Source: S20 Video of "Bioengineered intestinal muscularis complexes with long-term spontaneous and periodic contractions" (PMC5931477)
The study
The authors develop serum-free media for cells isolated from the smooth muscle layers of mouse and human intestine (smooth muscle cells, enteric neurons and glia, and interstitial cells of Cajal), and assess their contractile behaviour by video microscopy.

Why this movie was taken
It is the native-tissue reference for the cultured human fetal cells. It shows a piece of intestinal muscle stripped from a 16-week-old human fetal bowel, kept for 2 days at 37°C in DMEM with antibiotic-antimycotic, then filmed at room temperature (22 to 25°C). No drug or stimulus is mentioned. Single panel, transmitted light (the methods give phase contrast for non-GFP samples); no fluorescent marker, and the thick tissue appears dark on a grey background. A white arrow is drawn on the frames; the caption does not explain it, but in related movies arrows mark the spot measured. Magnification 40x; no scale bar or clock visible. Playback is at 20x speed; the real frame interval is not given.

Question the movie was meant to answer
Does the unstimulated muscle strip move or change shape over time, and if so, where and with what timing?

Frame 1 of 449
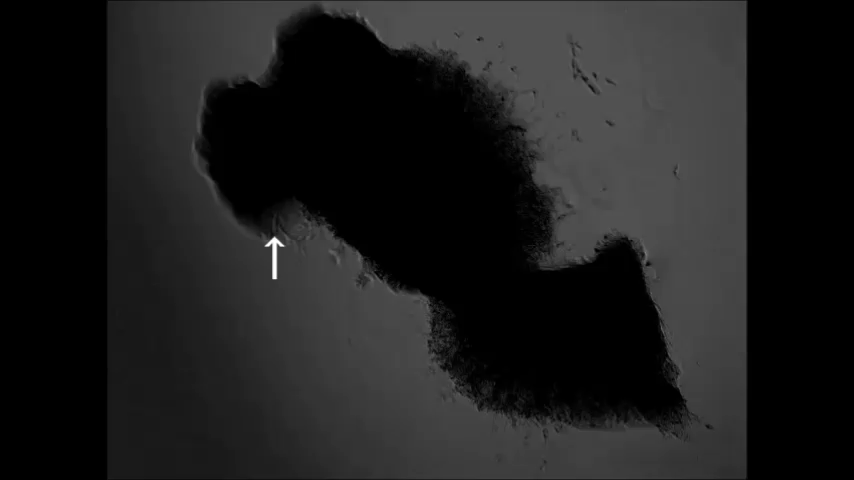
This is a piece of fetal gut wall muscle, probably still holding the cells that make gut motility: sheets of smooth muscle, interstitial cells of Cajal (ICC), and enteric neurons and glia. In mature gut, ICC generate rhythmic slow waves, largely through the calcium-activated chloride channel ANO1. The depolarisation spreads into coupled smooth muscle, opens L-type calcium channels, and the calcium entering activates myosin light-chain kinase, so the muscle shortens. Neurons adjust and coordinate this rhythm. At 16 weeks the muscle layers and ICC are present, but neural control is still maturing, so any spontaneous activity could be mainly myogenic or ICC-driven. With no stimulus given, the movie asks whether the strip still contracts by itself after two days ex vivo; room temperature should slow any rhythm.

For now the tissue is a cohesive mass, too thick to pass light, so cell types and layers cannot be told apart and movement will be readable mainly at its margins. The lobed end has a smooth rim, perhaps folded or curled muscle, while the frayed flanks are probably torn bundles from stripping. The arrow marks a thin, translucent, fibrous area in a notch beside the lobe, where shortening would be easy to see. One frame cannot show whether the muscle is relaxed or contracted, or confirm that it is viable.

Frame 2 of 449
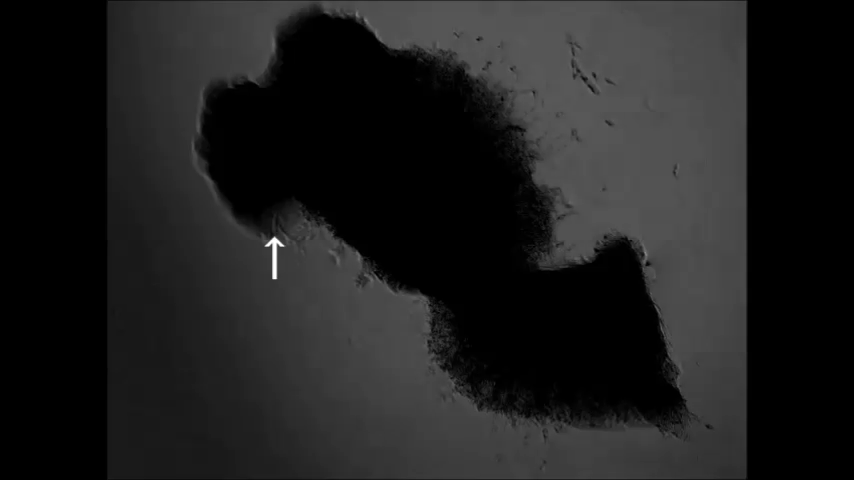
The muscle does not visibly shorten or relax over this single frame step: the lobed end, the thin fibrous notch at the arrow and the torn flanks all keep their outlines. This stillness does not yet separate resting muscle from muscle holding steady tone, or from tissue that has lost its activity. Smooth muscle is slow because calcium must first activate myosin light-chain kinase and myosin must then be phosphorylated before cross-bridges cycle, so a contraction generally develops over seconds, and more slowly in the cold. If playback runs at an ordinary video rate, one frame at 20x probably covers only about a second, which could easily fall between contractions or within the start of one.

The small elongated fragments lying free beside the flank, perhaps shed cells or bits of muscle, also stay put. They can serve as a fixed reference for telling true shortening from drift of the whole strip.

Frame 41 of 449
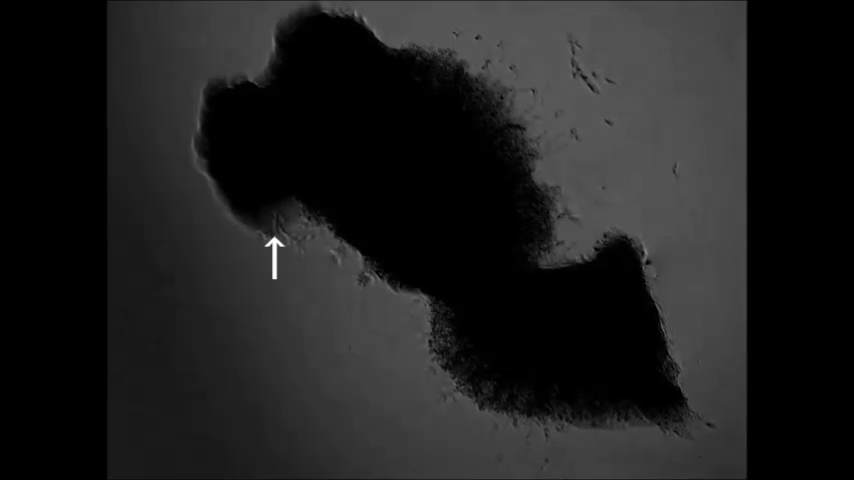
The strip makes no strong contraction, but its lobed end is not quite still: it swings slightly away from the notch around frames 28 to 34 and has started back by frame 41. The swing is only about half a percent of the strip's length, yet the lobe's rim, upper corner and shoulder share it while the lower flank and far end hold, so it is local to this end and not a drift of the whole strip. The fibres at the arrow barely follow.

An out-and-back movement could be weak smooth muscle activity, with bundles at the lobe's base relaxing and then shortening again, although one so small might also be a flexible flap stirred by fluid. At an ordinary video rate this interval covers about 26 seconds, so the single-step reading no longer explains the lack of a strong contraction.

In adult human small intestine at body temperature, slow waves come about 8 to 12 times a minute. Here cooling may have slowed the ICC pacemaker, or slow waves may be depolarising the muscle too little to open enough L-type channels for a full contraction. Long pauses between contractions and steady tone also remain possible.

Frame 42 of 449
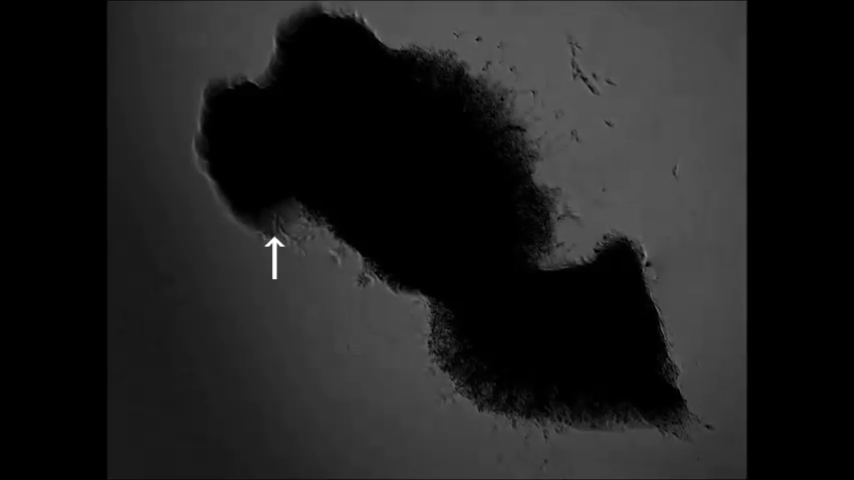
The muscle still shows no contraction that can be separated from passive movement. The end of the strip away from the arrow shifts very slightly, and its corner, knob and thin edge move together without changing shape. The free fragments nearby shift by about the same small amount in the same direction. Shortening muscle should pull on its own attached margins and leave loose fragments behind, so a small movement of the dish or medium explains this better than cross-bridge cycling. A weak contraction elsewhere in the strip, stirring the fluid or pulling on strands that hold the fragments, is possible but less likely. The lobed end and the fibrous notch at the arrow hold their outlines.

I earlier called the fragments a fixed reference, but they can evidently move too, so only tissue moving relative to them should count. One small step cannot show whether this shift continues or reverses, so the muscle's contractile state remains open.

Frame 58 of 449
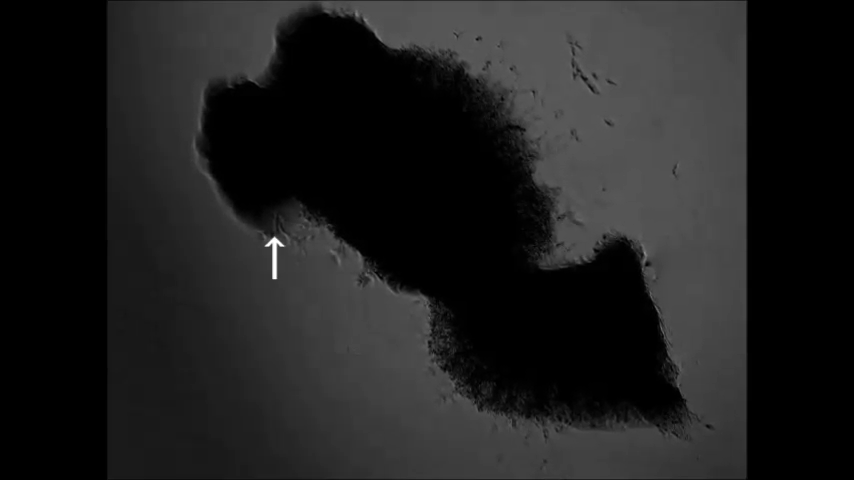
The muscle remains mechanically quiet apart from its lobed end, which finishes its small swing back toward the notch by about frame 45 and then stays drawn in. No larger shortening follows: the strands at the arrow keep their attachments, and the torn flanks and far end hold their shape. The slight shift seen at frame 42 is undone almost at once, which further supports a passive jolt over the start of a contraction.

The lobe's return after swinging out is the first hint that this end can move both ways, as muscle that alternately relaxes and shortens would, but it is too small to prove that the tissue is contractile.

At an ordinary video rate this stretch covers only about 11 seconds. ICC pacemaking is strongly temperature-dependent, so a cycle of 5 to 8 seconds at body temperature could plausibly lengthen to 15 seconds or more here, and this interval alone might miss a beat. The absence of a strong contraction since the first frame suggests that such contractions are widely spaced, or that slow waves are admitting too little calcium through L-type channels.

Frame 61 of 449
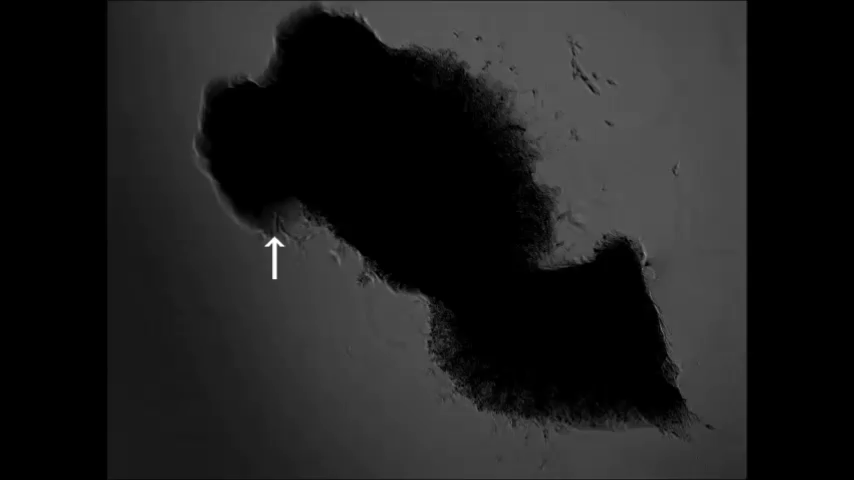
The muscle does not detectably contract or relax over this short step. The gap between the frayed flank and the knob at the far end neither narrows nor widens, and both edges keep their distances from the loose fragments, so this part of the strip is not bending or pulling in. The lobed end also holds its shape, and the strands at the arrow look only slightly crisper while keeping their attachments, which does not amount to shortening.

At an ordinary video rate these three frames would cover only 2 to 3 seconds. In cooled smooth muscle, that could fall within the delay between calcium entry and visible cross-bridge shortening, so the step adds little to the quiet already seen. It cannot separate a pause between slow contractions from steady tone or lost activity.

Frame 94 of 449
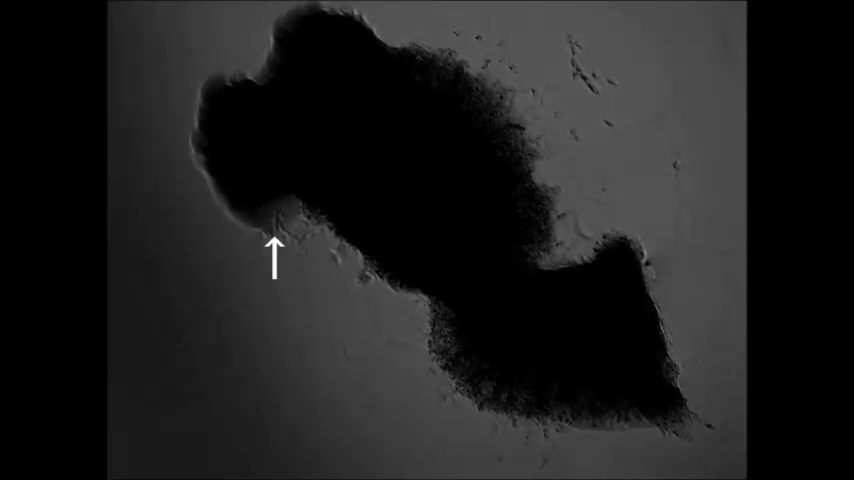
The lobed end of the strip now makes its clearest movement so far. After resting drawn in until about frame 68, its outer rim and upper corner creep away from the main body until about frame 90 and then level off. The distance is nearly one percent of the strip's length, larger than the small swing earlier. The torn flanks, the far end and most free fragments hold their places, so a whole-field shift like the one at frame 42 cannot explain this. The strands at the arrow barely move and keep their attachments.

The outward direction could mean that muscle in the lobe is relaxing and lengthening after holding tone, as myosin light-chain phosphatase dephosphorylates myosin. Alternatively, bundles shortening across the lobe could squeeze it longer, or unequal shortening of its layers could bend it. At an ordinary video rate the advance takes roughly 15 seconds, plausible for cooled smooth muscle. Passive uncurling remains possible, although it would not easily account for the small return seen before frame 58; a larger return inward would favour contractile activity, and repeated cycles would point to a pacemaker.

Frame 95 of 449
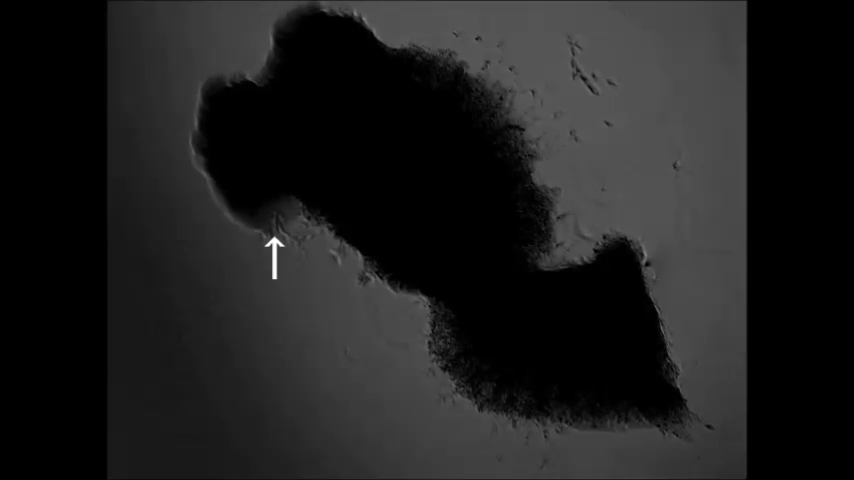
The lobe holds the extended position it reached by frame 94, with no detectable return or further advance over this single step. Its rim keeps its distance from the main body, and the strands at the arrow keep their spacing and attachments, so any force still acting on the lobe is not moving it measurably.

This pause fits the levelling off already seen, but does not show which process moved the lobe. Muscle that has finished relaxing would rest here, bundles holding tension with myosin still phosphorylated would also look still, and so would a passively uncurled flap that has reached its resting shape. At an ordinary video rate the step covers only about a second, short compared with the calcium removal and myosin dephosphorylation that would end a contraction in cooled smooth muscle. The lack of immediate recoil therefore does not count against contractile activity.

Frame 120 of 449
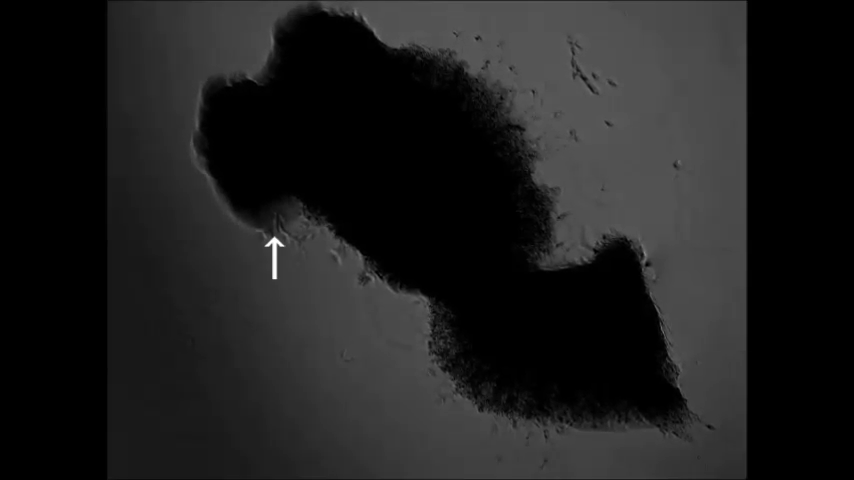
The lobe makes a small return toward the notch and starts to give it up again, so its position at frame 95 was not a final resting shape. Its rim and upper corner draw slightly inward between about frames 105 and 112, by less than half a percent of the strip's length, and have begun to ease out by frame 120. The strands at the arrow keep their attachments, and the torn flanks and far end are quiet. A faint loose fragment in the medium below the strip drifts slowly while those tissue edges stay put, so it is probably carried by the fluid and not pulled by muscle.

At an ordinary video rate the inward part takes about 5 seconds within an interval of 17. A flap that was only uncurling should not turn back, and neither should muscle simply losing tone, so weak shortening at the lobe's base is now a reasonable reading: a little calcium entry, brief myosin phosphorylation, then relaxation. The movement is small enough that fluid disturbance cannot yet be excluded, and it is too soon to speak of a pacemaker rhythm.

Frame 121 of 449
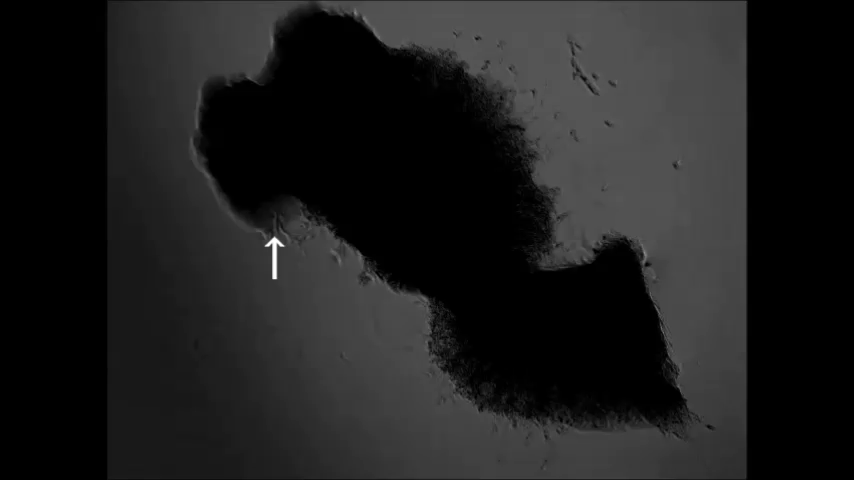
The muscle does not measurably shorten or relax over this single step. The lobe keeps its position, the strip's lower flank holds its contour, and the small tufts along it stay at the same spacing from the main body. The strands at the arrow look more sharply defined but keep their attachments, and because fine texture sharpens across the whole strip at once, this is an image refresh rather than fibres tightening.

The faint loose fragment in the medium below the strip appears slightly displaced again while the nearest tissue edge stays still. That fits drift in the fluid better than a pull from muscle, although the refresh may exaggerate the step, so its speed says little.

At an ordinary video rate this adds less than a second, too short to show whether the lobe goes on easing outward after its small return. It does not help separate muscle relaxing after a weak contraction from a flap settling passively.

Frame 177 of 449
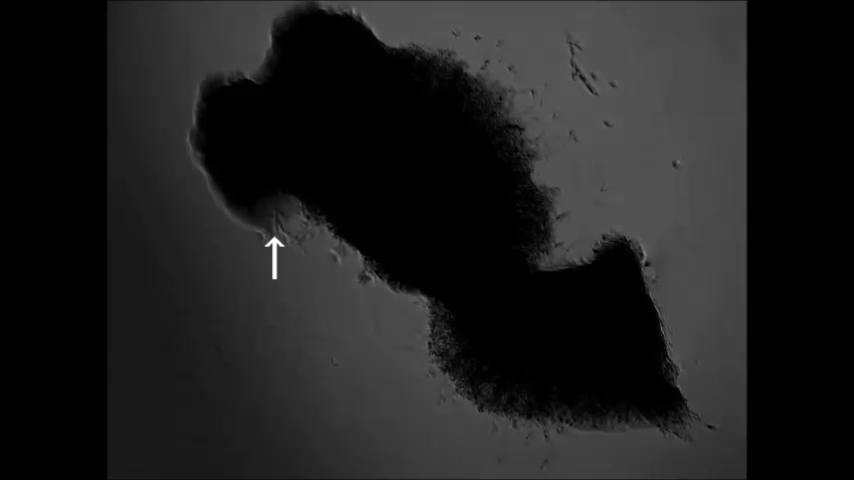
The lobe swings farther out and then partly back, so its movement is not one-way. Its outer rim and upper corner creep away from the main body until about frame 150, draw slightly in again to about frame 171, and are moving out once more at frame 177. The outward part is again a little under one percent of the strip's length and the return about half of that. The tissue at the arrow barely shifts, so the lobe probably swings or stretches about its base. The torn flanks and far end stay quiet, making whole-strip drift an inadequate explanation.

At an ordinary video rate this takes about 37 seconds. Small inward movements on top of a larger outward trend fit muscle that is losing tone overall, as myosin is dephosphorylated, while weak local contractions briefly interrupt the lengthening. ICC could trigger these, but so few and such small returns do not establish a pacemaker rhythm. A loose particle below the strip drifts slowly and steadily in one direction, so a steady current may press on the lobe, but it would not easily make it reverse.

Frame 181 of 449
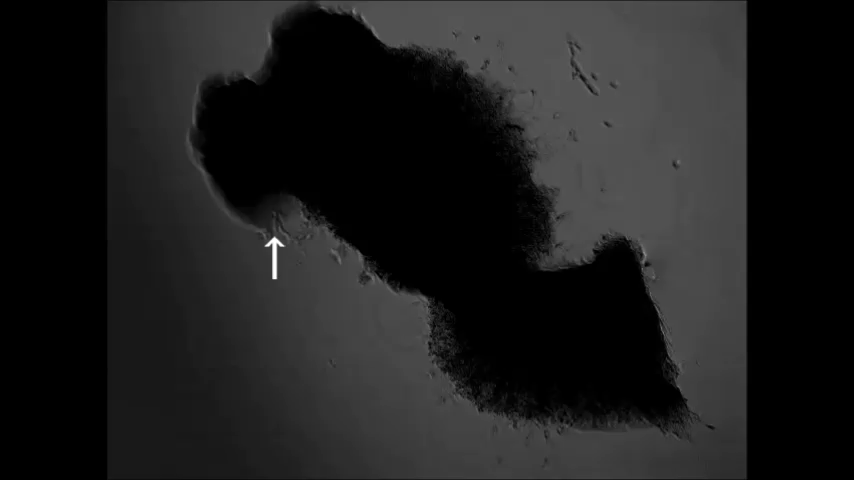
The muscle holds its new position, and the lobe neither advances further nor recoils measurably over these four frames. Its rim and corner keep their distance from the main body, and the strands at the arrow keep their attachments and spacing. Fibre texture sharpens across the whole strip at the last frame, which is an image refresh and not bundles tightening.

At an ordinary video rate this covers only about 3 seconds. The hold comes just after the lobe has swung out again, but is too short to tell muscle resting at a longer length from slowly cycling cross-bridges keeping tension, or from a pause between one small in-and-out movement and the next.

A loose particle in the medium below the strip shifts slightly again while the lobe stays still. Fluid drift of this size evidently need not move the lobe, which further weakens flow as the cause of its swings, though stronger flow earlier is not excluded.

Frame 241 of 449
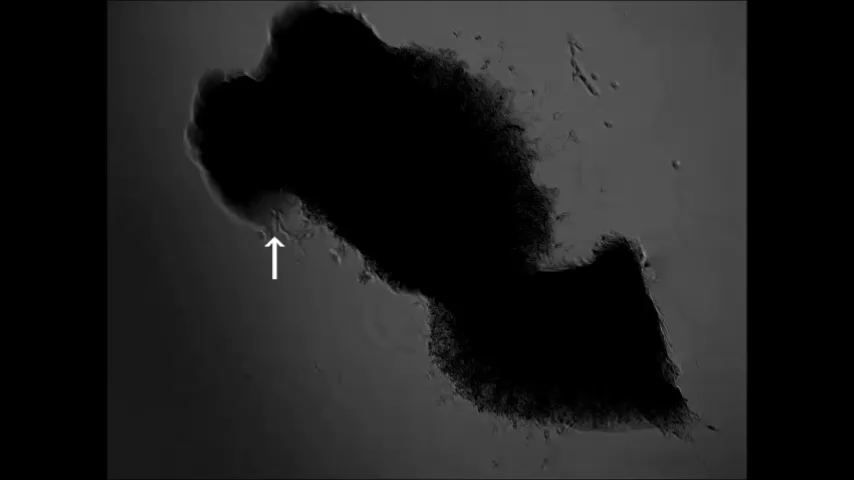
The lobe makes another small return toward the notch and then its largest outward swing so far. Its rim edges inward until roughly frames 205 to 213, then it moves away from the main body, mostly between frames 213 and 230, and creeps only slightly farther to frame 241. The outward part is about one percent of the strip's length. The strands at the arrow keep their attachments and shift only a little, and the torn flanks and far end stay quiet, so the lobe again swings or stretches about its base.

At an ordinary video rate the main outward movement takes about 12 seconds in an interval of 40. Simple viscoelastic uncurling should slow steadily and not turn back, so it fits poorly. Weak contractions that briefly draw the lobe in, each followed by relaxation to a longer resting position, fit better; ICC might trigger them, but the returns are small and unevenly spaced, so a pacemaker rhythm remains unproven. A loose particle below the strip drifts at a steady pace throughout, whichever way the lobe moves, which further weakens flow as the cause.

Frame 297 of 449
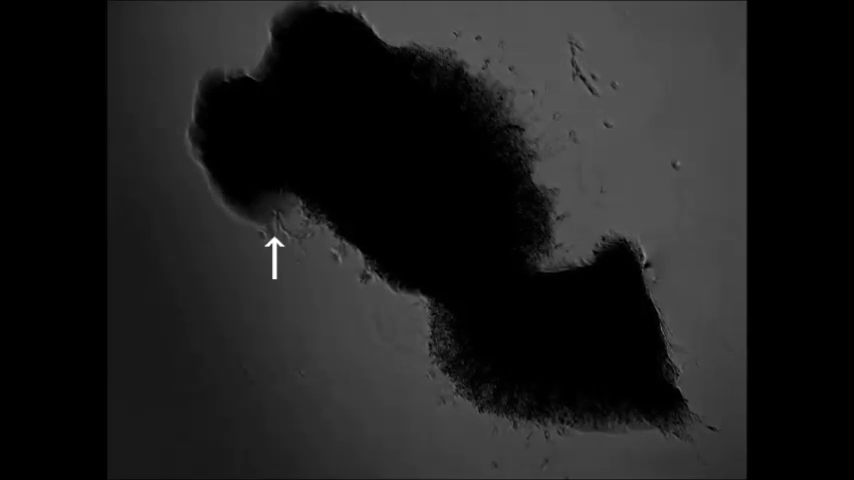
The lobe stays extended at first, with slight fluctuations, then draws a little toward the main body between about frames 265 and 285, and keeps part of that return to frame 297. The movement is less than half a percent of the strip's length, like the earlier small returns. The torn flanks and far end keep their places, so this is not drift of the whole strip. The strands at the arrow shift only marginally and stay attached.

An inward return is hard to get from passive uncurling or an adhesion giving way, and this is now one of several, so weak active muscle becomes the better explanation. Bundles shortening at the lobe's base could be pulling it in as calcium activates myosin light-chain kinase, or muscle that bent it outward could be relaxing. The loose particle below the strip keeps drifting the opposite way, arguing against flow.

At an ordinary video rate this covers about 37 seconds. The returns have come at uneven intervals of tens of seconds, which is slow and too irregular to establish an ICC rhythm.

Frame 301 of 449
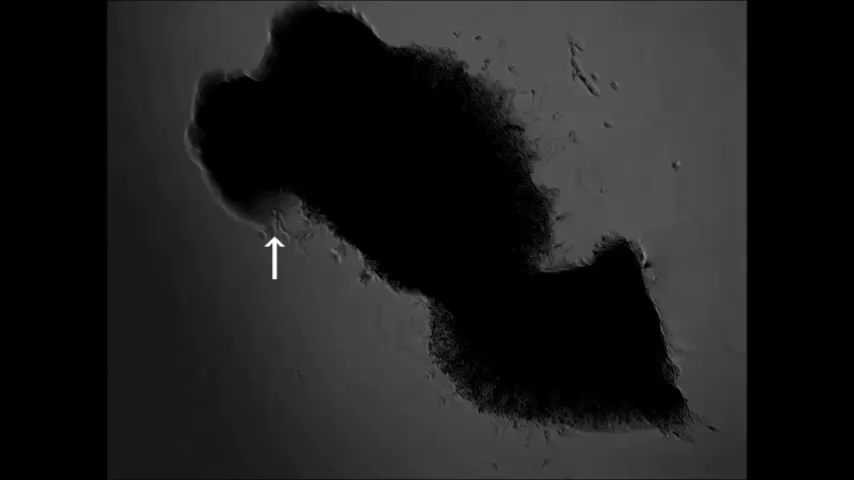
The muscle does not continue the small inward return seen before frame 297. The lobe keeps its distance from the main body through most of this interval and, if anything, has begun to ease outward by frame 301. Texture sharpens across the whole strip in the last step, so that change in detail is an image refresh and not a contraction or relaxation. The strands at the arrow look crisper yet keep their attachments, and the torn flanks and far end stay quiet.

Easing out after a small return would fit relaxation following a weak local contraction, as the earlier ones did. At an ordinary video rate these four frames cover only about 3 seconds, short for calcium removal and cross-bridge detachment in cooled smooth muscle, so the step cannot show how far the lobe will go. An ICC-driven rhythm remains unproven.

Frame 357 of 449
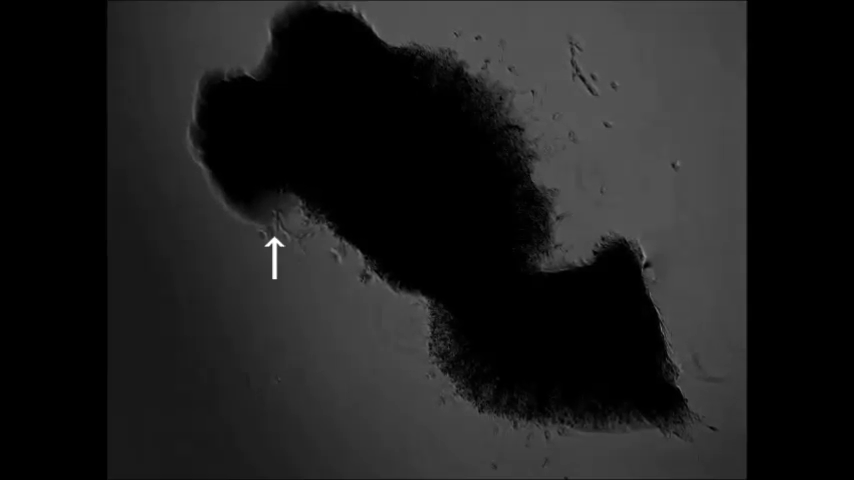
The lobe now makes its strongest inward movement so far, probably a weak contraction. It creeps outward until roughly frames 330 to 338, then bends back toward the main body and the notch, by nearly one percent of the strip's length at frame 357. Its rim, lower margin and upper corner share the movement, and the opaque edge above the fibrous area moves toward the strands at the arrow, while the strands themselves, the torn flanks and the far end hardly move. The loose particle below the strip keeps its steady drift against the lobe's motion, so flow is a poor explanation.

This return weakens one-way uncurling or staged loss of tone as complete explanations. Smooth muscle may be shortening on the notch side as calcium activates myosin light-chain kinase, or bundles that bent the lobe outward may be relaxing, with elastic recoil bringing it back.

At an ordinary video rate the return takes roughly 13 to 18 seconds, plausible for cooled muscle. In human fetal small intestine studied at 37°C, contractions at 13 to 15 weeks persist when nerves are blocked, and neural influence appears around 18 weeks (PMC10170115), so neural drive need not be invoked here. The returns so far are too uneven to establish an ICC rhythm.

